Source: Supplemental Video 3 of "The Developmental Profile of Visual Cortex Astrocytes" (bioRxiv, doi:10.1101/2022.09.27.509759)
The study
The authors examine the electrical properties, shape, gap-junction coupling and spontaneous calcium activity of layer 5 astrocytes in acute visual cortex slices from C57BL/6J mice aged postnatal day (P) 3 to 30.

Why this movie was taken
It is the sample calcium recording from a P22 astrocyte; a companion movie shows a P8 cell. Astrocytes were found with the red dye SR101, then patched and filled through the pipette with the calcium dye Fluo-5F (200 µM; brighter when calcium rises) for 15-20 min. No stimulus is described. One focal plane was imaged by two-photon microscopy at 930 nm. The file is a single panel in false colour, dark purple to yellow-white; it has no colour key, and we assume it shows Fluo-5F. Frames were taken at 2.1-4.2 per second; the text gives the length as 150 s in one place and 180 s in another. No clock or scale bar is visible in the two frames checked. Identification as the P22 cell rests on the file's caption; nothing in those frames states the age.

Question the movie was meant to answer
What spontaneous calcium activity, if any, does an astrocyte of this age show, and how is it distributed over the cell and over time?

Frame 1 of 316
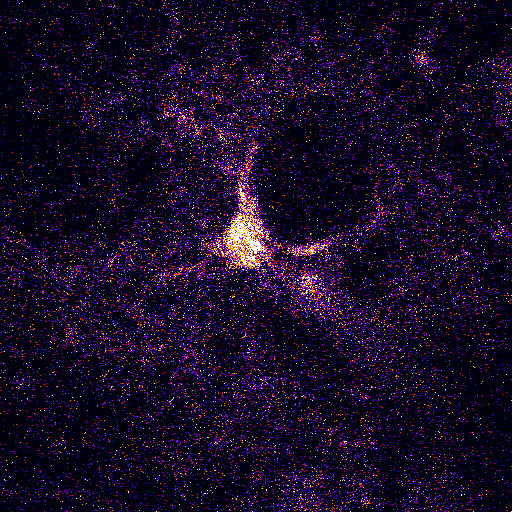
A single layer 5 astrocyte, filled through the patch pipette with Fluo-5F, is about to be watched for calcium rises that it generates without a stimulus. Its soma gives off a few thick branches that divide into leaflets too fine to resolve, which in mature cortex wrap synapses, and endfeet that contact vessels. In other astrocyte studies, somatic and branch calcium rises come largely from ER release through IP3 receptors [PMC6726244], while small events in fine processes also draw on mitochondria and entry across the membrane [PMC8533159]. The recording asks where such events arise in this cell, and whether they stay local or spread.

For now the frame gives only a baseline. The soma and the branches leaving it are brightest, but they also hold the most dye per focal volume, so their brightness alone does not show high calcium. Fluo-5F binds calcium rather weakly, so resting processes should be dim. The faint, grainy haze around the branches is probably the leaflet arbor, and the rounded dark gaps that branches skirt are probably neuronal cell bodies, which exclude the dye, though the largest could be a vessel. The diffuse patch below the right-hand branch, with a fainter tail leading away from the cell, is probably the dye-filled patch pipette lying out of focus, not part of the astrocyte. A few processes in the upper arbor are brighter than their neighbours and may already be active; only change over time can show that.

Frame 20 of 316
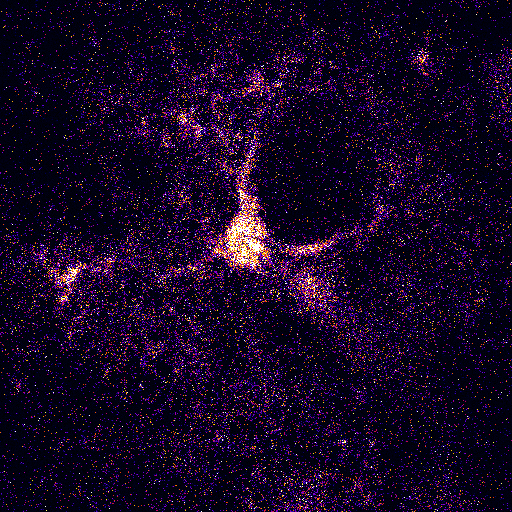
The astrocyte now produces calcium rises in two separate parts of its fine arbor while its soma stays steady. Processes in the upper arbor, already bright in the first frame, reach about twice their later resting level within a second or two, sink over the next few seconds, and rise again in the last third of the interval. Such repetition suggests a local store or entry site that can refire within about 7 s.

On the left side, a forked distal process that was barely visible at the start begins as a small spot about 6 s in and ends as the brightest structure outside the soma and its main branches, at roughly two and a half times its resting level. This takes about 3 s, too fast for dye filling, and a focus shift is unlikely because the soma and main branches keep their appearance. The intermediate branch just inside the fork rises within about half a second of it, and a finer twig farther out follows up to a second later. Calcium may therefore spread outward from this region, although separate sites firing almost together would look similar. Store release through IP3 receptors, perhaps with membrane entry, is a plausible source.

The patch below the right-hand branch does not change, as expected of the pipette.

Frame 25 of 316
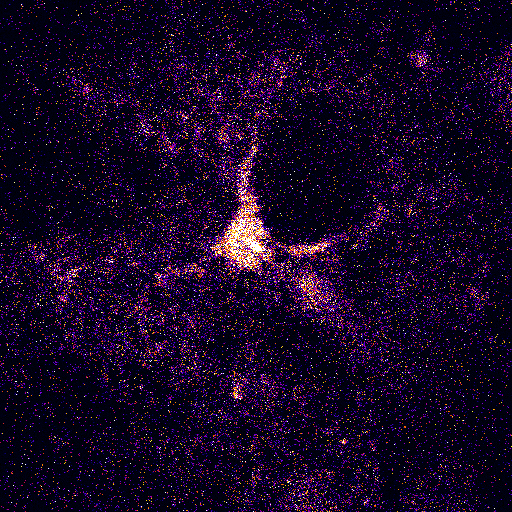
The distal process on the left is ending its calcium rise, while the soma and main branches hold steady. Its fork is still distinct through most of the interval, then loses about half of its rise by the end. At about 2.1 frames per second, which 316 frames in 150 s gives and which fits the stated acquisition rates, this loss takes 2-3 s. Calcium is probably being pumped into the ER by SERCA and out across the membrane, while also diffusing away and binding buffers, including Fluo-5F itself.

The event therefore looks brief and confined to one part of the arbor, with no brightening that advances to the soma.

The upper arbor's second rise also fades as processes beside it begin to brighten, so that region is passing activity among several small sites or firing them in turn. A compact spot in the arbor below the soma builds over the last second or so, which favours a new microdomain event over single-frame noise.

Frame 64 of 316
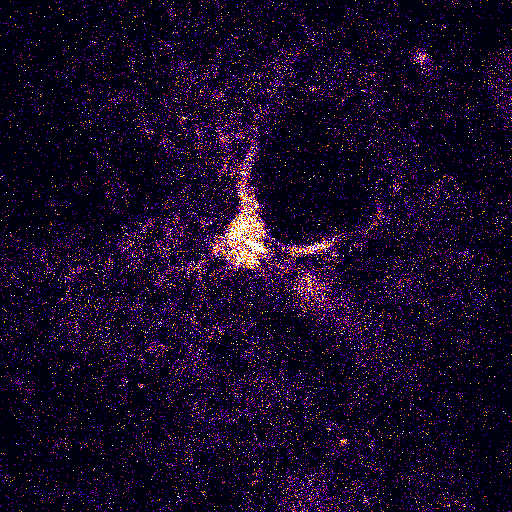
The arbor fires at a series of separate sites over these roughly 18 s while the soma stays steady. The upper arbor rises first, reaching about twice its resting level some 1.5 s in and fading within a few seconds. The spot below the soma is gone by the second second, so its event was real but lasted only about 3 s. Between the soma and the earlier distal fork, a cluster of processes then roughly doubles its signal about a third of the way through and stays up for nearly 5 s, and fine processes at the far right edge of the arbor fire at nearly the same time. Microdomains releasing calcium from ER stores, or admitting it across the membrane, would fit.

Midway to late, a small site above and to the left of the soma and fine processes beyond the tip of the ascending branch brighten together. The ascending branch near the soma rises with them, by only about 15%, so activity is probably not limited to leaflets. In the last 3 s a broader band just left of the soma builds and holds, which makes it an event rather than noise, and the proximal right-hand branch begins a slight rise.

The distal fork stays quiet, so its event was not sustained.

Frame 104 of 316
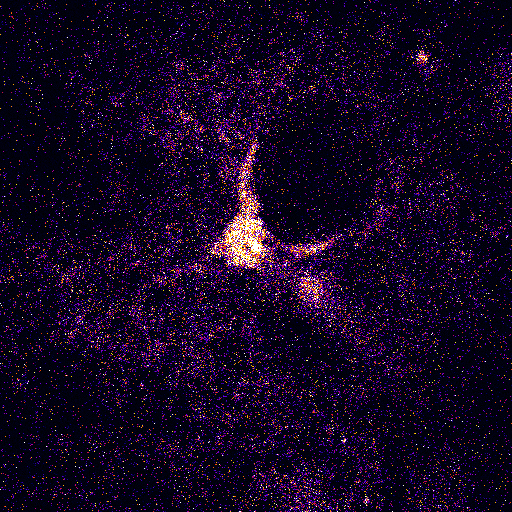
The astrocyte's calcium activity now includes small rises in two main branches as well as brief events in its arbor, while the soma holds steady. The proximal right-hand branch is up by about 20% in the first second or two and then returns to rest. The band left of the soma fades over the same time.

The compact site below the soma, which fired earlier, more than doubles its signal about 4 s in and falls within about 3 s, with neighbouring processes rising just after it. Its return at the same place favours a microdomain whose stores refill. Another compact site, well below the soma, doubles about 13 s in and fades over some 4 s.

The ascending branch near the soma then rises by roughly 25-35%. Several upper arbor processes beside it follow about 2 s later, reaching up to twice their resting level and fading by the end, as the branch has already declined. This order suggests calcium or IP3 spreading outward from the branch into the arbor it supplies, although a shared input with different delays would look similar. The left-hand branch and the process descending from it also rise faintly late on. The pumps probably clear each of these before the soma is reached.

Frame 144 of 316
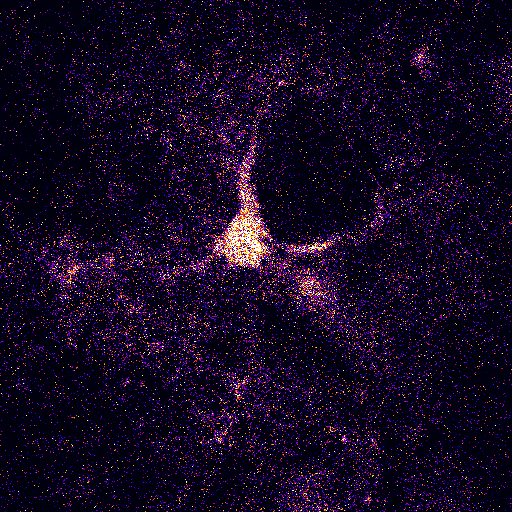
The astrocyte now produces its strongest branch rise so far, in the distal stretch of the right-hand branch, where it curves around the large dark gap. Fine processes beyond the segment brighten first, a little before the middle of the interval. The segment follows about 2 s later and reaches about twice its resting signal, and the stretch linking it toward the soma rises over the next 2-3 s. All have largely faded some 3 s after the peak. Calcium probably moved inward from the fine processes, with IP3-sensitized ER recruited in turn, and stopped before the proximal branch, which does not change with the distal rise. SERCA uptake and extrusion would end it.

The upper arbor fires early, and processes beyond the tip of the ascending branch rise twice, about 10 s apart, so local sites there refire. The site below the soma also fires again about 6 s in.

In the last 2 s the distal left fork lights up again, with the intermediate branch following by half a second to a second, and the site below the soma rises together with thin processes beneath it. These last through several frames, so they are real events. Separate sites and times still suggest independent microdomains rather than a cell-wide wave.

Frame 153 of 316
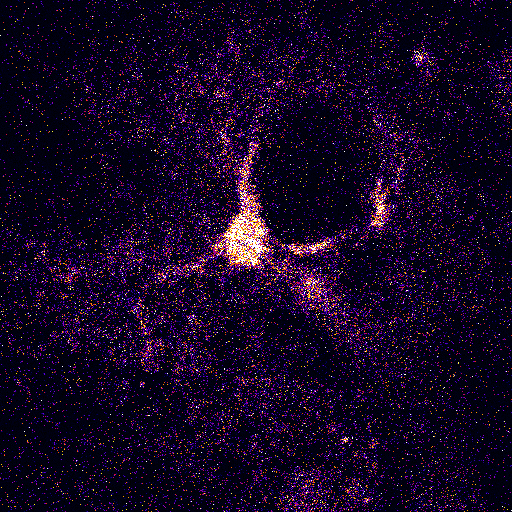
The astrocyte is now raising calcium along a whole branch and re-firing a site used earlier, while its soma stays steady. The left-hand event begins near the bend where the branch turns into its descending process. From there the rise moves both ways: inward along the branch, reaching the stretch next to the soma about a second later, and outward down the descending process, whose lower tip follows over 2-3 s and is among the brightest parts at the end, as the branch itself dims. The signal doubles or more at its peak. IP3-driven release recruiting neighbouring ER on both sides of a starting point would fit. The distal fork and intermediate branch fired 2-3 s before and are fading, so the bend may have been triggered from them, but no continuous front joins the two.

The right-hand branch's distal segment, which fired before, brightens abruptly in about the last second, as do thin processes beyond it. Its proximal stretch does not change, so this segment probably reloads its stores and fires on its own.

The distal left process and the site below the soma fade within the first second or two, ending brief local events.

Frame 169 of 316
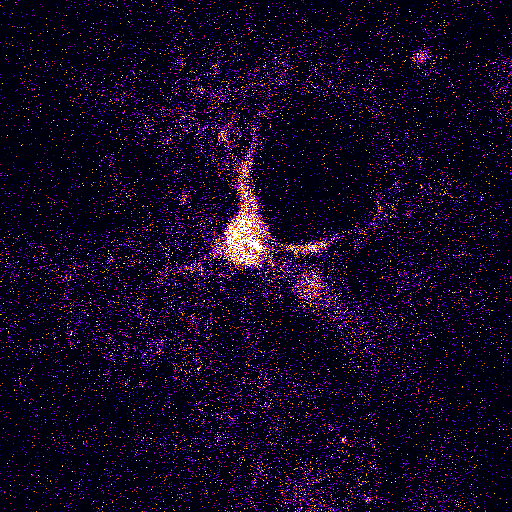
The astrocyte now completes and then clears the rise in its right-hand branch, while the soma stays steady. The distal segment and the processes beyond it peak in the first second. The faint stretch linking the segment to the proximal branch follows within about half a second and fades over 1-2 s, so calcium spread a short way back toward the soma, as in this segment's previous event. The proximal stretch itself does not change, and the segment dims over about 4 s to a faint curve. Release probably stops there because too little IP3 or calcium reaches the neighbouring ER to recruit it, while SERCA and membrane extrusion remove the rest.

The left-hand branch and its descending process fade over a similar period. As they do, new sites fire elsewhere: fine processes between the soma and the distal fork are strongest about 2 s in, small sites above and to the left of the soma rise by about 80% for some 3 s midway, and several processes well below the soma flare one after another. The spot beside the ascending branch stays close to the brightness it usually has, so here it is probably just a thicker process lying in focus.

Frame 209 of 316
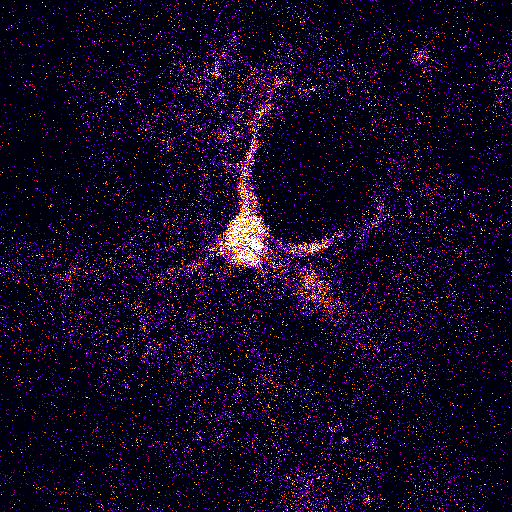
The astrocyte now raises calcium twice along the distal part of its ascending branch, in opposite directions, while its soma holds steady. Fine processes beyond the tip brighten together about 6 s in and peak at about twice their resting level. As they fade, the rise moves inward along the distal branch over about 3 s, reaching the stretch just above the proximal trunk before it dies away. This looks like a front that starts in the arbor and invades the branch without reaching the soma.

Small sites in the upper arbor then flare separately, one of them from about 3.5 s before the end and still bright. In the last 1.5 s the branch fires again, this time starting in the middle of its distal stretch and becoming a continuous bright line that bends over the large dark gap, with its far end rising half a second later. IP3-driven ER release along this stretch, refilled in the 7-8 s since its last peak, is a plausible source.

The right-hand branch does not change and the spot beside the ascending branch stays near its usual level, which argues against a focus shift.

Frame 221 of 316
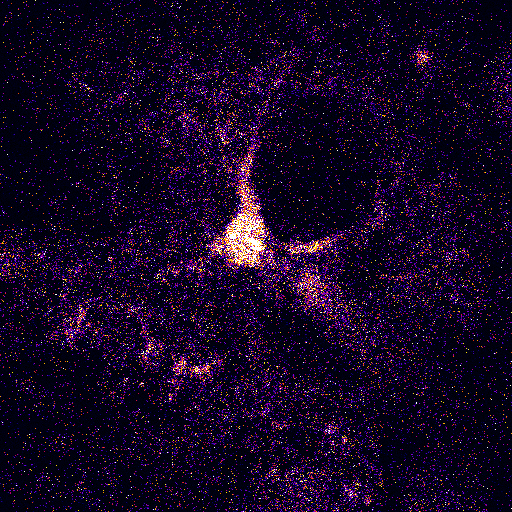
The astrocyte is clearing calcium from its ascending branch while new rises build in the fine arbor on the left. The ascending branch's distal stretch stays bright for the first second or so; the rise then shifts outward to processes at its tip and is faint some 4 s after the branch peaked. The soma and right-hand branch hold steady meanwhile, which favours a real local transient over a focus shift.

At the outermost left of the arbor, a patch of processes rises to nearly three times its resting signal, peaks about 2.5 s in and is still declining at the end. A small process far to the right fires weakly midway. Neither is linked to the ascending branch by any visible front.

In the lower-left arbor, the thin process descending from the left-hand branch becomes patchily visible midway. A cluster beyond its lower tip then more than doubles in the last second or so, and a separate process farther left sharpens with it. The left-hand branch near the soma does not brighten first, so this rise probably began within the fine processes. Near-simultaneous firing could reflect calcium or IP3 spreading between linked processes, or a shared input such as nearby synaptic activity; the frames cannot distinguish these.

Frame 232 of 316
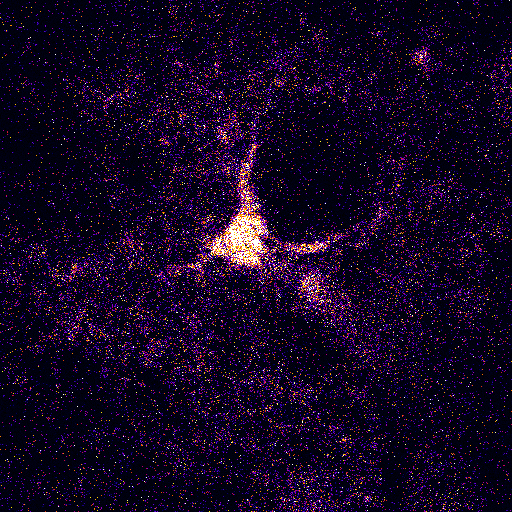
The astrocyte ends the rise in its lower-left arbor and then begins a separate one at the margin of its soma. The cluster beyond the descending process weakens within about a second, is only a trace after two, and is lost in the haze by about three. The descending process and the separate process farther left fade over much the same time. All of them dim in place, which fits local SERCA uptake, membrane extrusion and diffusion into neighbouring leaflets. Well below the soma, a pair of small spots is strongest in the first second and fades over about 3 s, so it is probably an independent microdomain. A site above and to the left of the soma fires about 2 s in.

About 3 s in, the left margin of the soma, where the left-hand branch leaves, brightens suddenly and rises by nearly half by the end. The base of the branch rises with it more modestly. The rest of the soma begins to lift 1-1.5 s later, by about 5%. The pipette and right-hand branch do not change, so this is probably a calcium rise that starts at the branch base or the soma's edge and is entering the cell body. No front connects it to the lower-left cluster. The soma is close to the top of the display range, so its true rise may be larger.

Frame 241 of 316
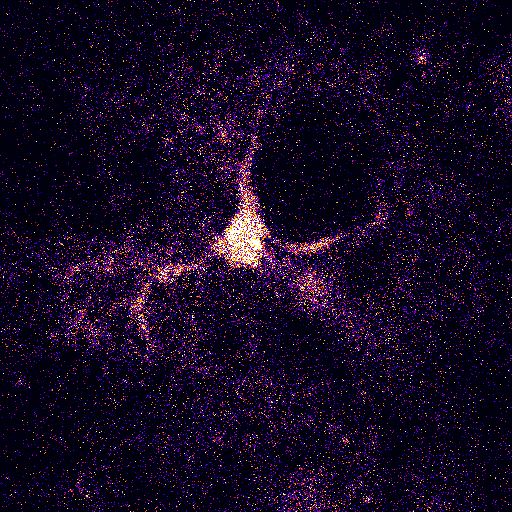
The astrocyte holds a modest calcium rise across its soma while its left-hand branch and descending process fire again. The soma stays about 5% above its earlier level throughout, still strongest at its left margin, so the rise that began there has spread over the cell body.

For about the first 2 s the left arbor is almost quiet. The intermediate branch rises first, a second and a half before the end. The upper part of the descending process follows about 0.7 s later, then its bend into the left-hand branch, and the branch itself lights progressively toward the soma, so that by the end the process and branch form one continuous bright line. The rise is therefore moving inward from the arbor. The previous event here began at the bend and ran both ways, so this region can probably be ignited from different points, as expected if IP3-sensitized ER releases calcium wherever a neighbouring site triggers it.

The distal fork begins to strengthen in the last frame, which suggests linked processes or a shared input. Because the soma rose about 4-5 s earlier, this branch event did not cause the somatic rise; raised calcium or IP3 at the branch base might have primed the arbor, but the order of firing does not show that.

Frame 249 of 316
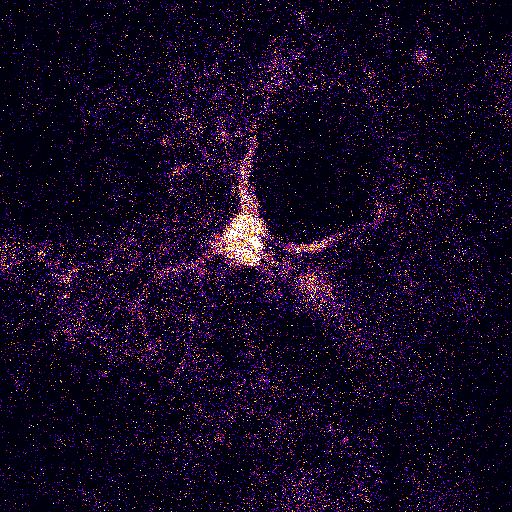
The astrocyte now spreads its left-arbor calcium rise across several linked processes, the most extensive event so far, and then clears it, all within about 4 s. The left-hand branch and descending process peak in the first second, the distal fork within about a second and a half, and a finer outer twig and the process below the fork at about the same time or just after. The patch at the outermost left, which fired on its own before, brightens only in the last half second or so. With the intermediate branch having risen first, this order fits an outward-moving front, with IP3-sensitized ER recruited in turn, although a shared input with different delays could mimic it.

On the left-hand branch, brightness also shifts toward the soma, reaching the stretch next to it in about the first half second. The soma does not rise in response. It instead falls back from its earlier modest rise to its resting level, so the branch rise probably dies out near the base, where the larger volume would dilute and buffer it. The branches and fork then fade together over about 2 s, consistent with SERCA uptake and extrusion. A fine process above and left of the soma more than doubles in the last second.

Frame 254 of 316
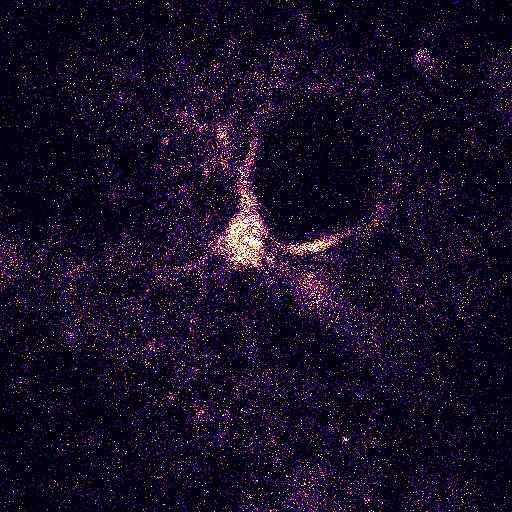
The astrocyte is finishing its large left-arbor event while two further sites fire, one beside the ascending branch and one in the proximal right-hand branch. On the left, the intermediate branch, the fork and the left-hand branch sink toward the haze, consistent with continued SERCA uptake and extrusion. The outermost left patch, by contrast, peaks at about three times its resting signal in the first half second and stays up, as the last part of that arbor to be reached.

From about 1 s into this 2 s interval, the spot beside the ascending branch strengthens by nearly half, with a short process angled toward it and a finer line running up and away to the left. The ascending branch stays steady, so this rise remains in fine processes. The small patch nearer the soma fades as this site rises, with no front joining the two.

The proximal right-hand branch brightens from about half a second in and ends some 40% above rest. Its distal segment does not follow, and the soma, ascending branch and pipette stay level, which argues for a real local rise rather than a focus shift. This same stretch rose more weakly much earlier, so it too can refire.

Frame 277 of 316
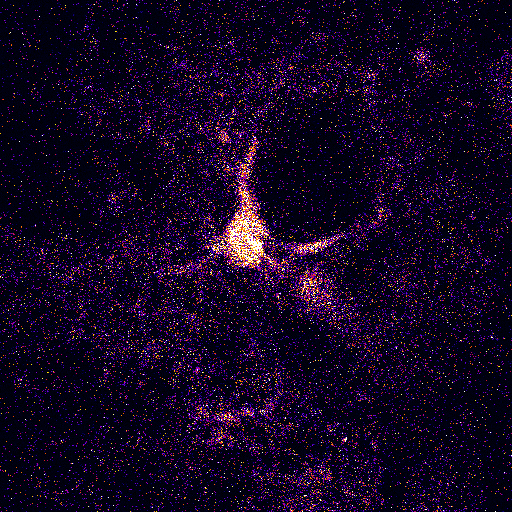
The astrocyte keeps firing separate sites, and calcium does not visibly invade the soma. The ascending branch's distal stretch rises again within the first second, by about 60% and almost at once along its length, becoming a continuous line along the upper edge of the large dark gap. It brightens a second time about 3 s in and is largely gone by about 5 s. It last fired some 23 s earlier, so its stores have probably refilled. The cluster in the lower-left arbor brightens about 2 s in, roughly doubles by about 3.5 s, and sinks into the haze over the next 2 s, with no visible front linking it to the branch.

The proximal right-hand branch declines steadily and reaches rest only after about 8-9 s, much slower than the finer processes. Its larger volume relative to pumping membrane may slow clearance, or release may continue there. The spot beside the ascending branch subsides over the interval, and the upper arbor fires once more about 5 s in.

At the end, a thin, upward-curving process well below the soma lights up. Its middle is bright one frame before the end, and the rise then extends along its length within about half a second, so a local site is probably recruiting its neighbours through IP3-sensitized ER.

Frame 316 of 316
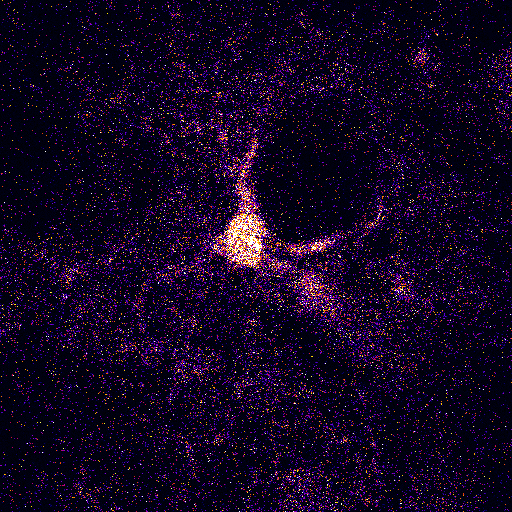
The astrocyte ends the recording with brief local calcium events scattered through its arbor and no new rise in its soma. The curved process well below the soma first passes its rise into a lower limb within about a second, then fades over some 2-3 s.

Separate sites then fire in succession. A small process well to the left of and above the soma more than doubles about 5 s in, lower-left processes and a far corner of the arbor follow, and the upper arbor rises at about 8-9 s. The ascending branch near the soma lifts slightly before that. At about 12-14 s, several processes well below the soma and one just above and left of it brighten within 2 s of each other. At the same time a distal process to the right of the soma doubles, and a second one nearer the soma doubles about 2 s later and holds to the end, so calcium there may be moving inward. The distal fork on the left rises by only about a third, but for some 6 s, and the lower-left cluster fires in the last 2 s.

Across the recording, this cell shows spontaneous, mostly asynchronous microdomains, with spread along linked branches in either direction and one modest somatic rise. IP3-driven ER release, perhaps with membrane entry, could explain them, but nothing here tests the source. A single cell in one plane also cannot show how activity changes with age.

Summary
An astrocyte typically raises calcium by releasing it from ER through IP3 receptors and admitting it across the membrane, then clears it with SERCA and membrane pumps. This cell did so mostly locally and asynchronously. At about 2.1 frames per second, the upper arbor was active from the start, and a distal left fork fired at about 9 s. Scattered arbor sites followed, with weak rises in the proximal right-hand branch at about 31 s and the ascending trunk at about 44 s, the latter 2 s before the upper arbor. The distal right-hand branch fired at about 62 and 73 s, and the left-hand branch at about 70 s. The ascending branch's distal stretch fired at about 91, 99 and 123 s. A rise began at the soma's left margin at about 108 s and lifted the whole soma by about 5% for some 6 s. The left arbor produced the largest event at about 113-118 s. The proximal right-hand branch rose by about 40% at 120 s, and a curved process below the soma fired at about 132 s. Most events lasted about 2-6 s, though the proximal right-hand branch took 8-9 s to recover. The calcium source was not tested.

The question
Yes, this astrocyte shows calcium activity with no described stimulus. Most events are brief and confined to fine processes or single branch segments, which fire at different times, and many refire. Calcium appears to spread along linked branches, and the soma rises once, but no cell-wide wave appears. In the companion P8 recording, by contrast, most of the arbor brightens together once, though one cell at each age cannot establish a trend. The movie answers partly. Frames 20, 130, 149, 154, 208, 221, 231, 243 and 278 show the clearest rises; frames 1, 104 and 316 are quieter but still contain small local signals. Much of the soma is at the top of the display range, so its rise is probably underestimated. One plane misses activity elsewhere.

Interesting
First, the somatic rise started at the base of the left-hand branch, 4-5 s before the large left-arbor event, and that event then reached the branch base without lifting the soma again. The base may hold its own release site, and dilution, buffering or recent release could block later invasion. I am fairly confident of the somatic rise, not of its size. Unsaturated ΔF/F traces in volumetric recordings, repeated with less dye because Fluo-5F itself buffers calcium, would test this.

Second, branches were recruited in different directions. The ascending branch fired inward from its tip at about 88-91 s and outward from its middle at about 98-99 s; the left-hand branch fired both ways from its bend at 70 s and mainly inward at 114 s. Its ER may be excitable from several points. Confidence is moderate at this frame rate; faster line scans, with IP3 uncaged at each site, would test it.

Third, strong branch-scale events came only after about 60 s, with weaker ones before. Activity may fluctuate with local synaptic input, or laser exposure or pipette dialysis may have raised excitability. Confidence in the timing is moderate, in any cause low. Longer recordings at varied laser power, with and without tetrodotoxin, and an unpatched cell expressing a genetic sensor would help separate these.

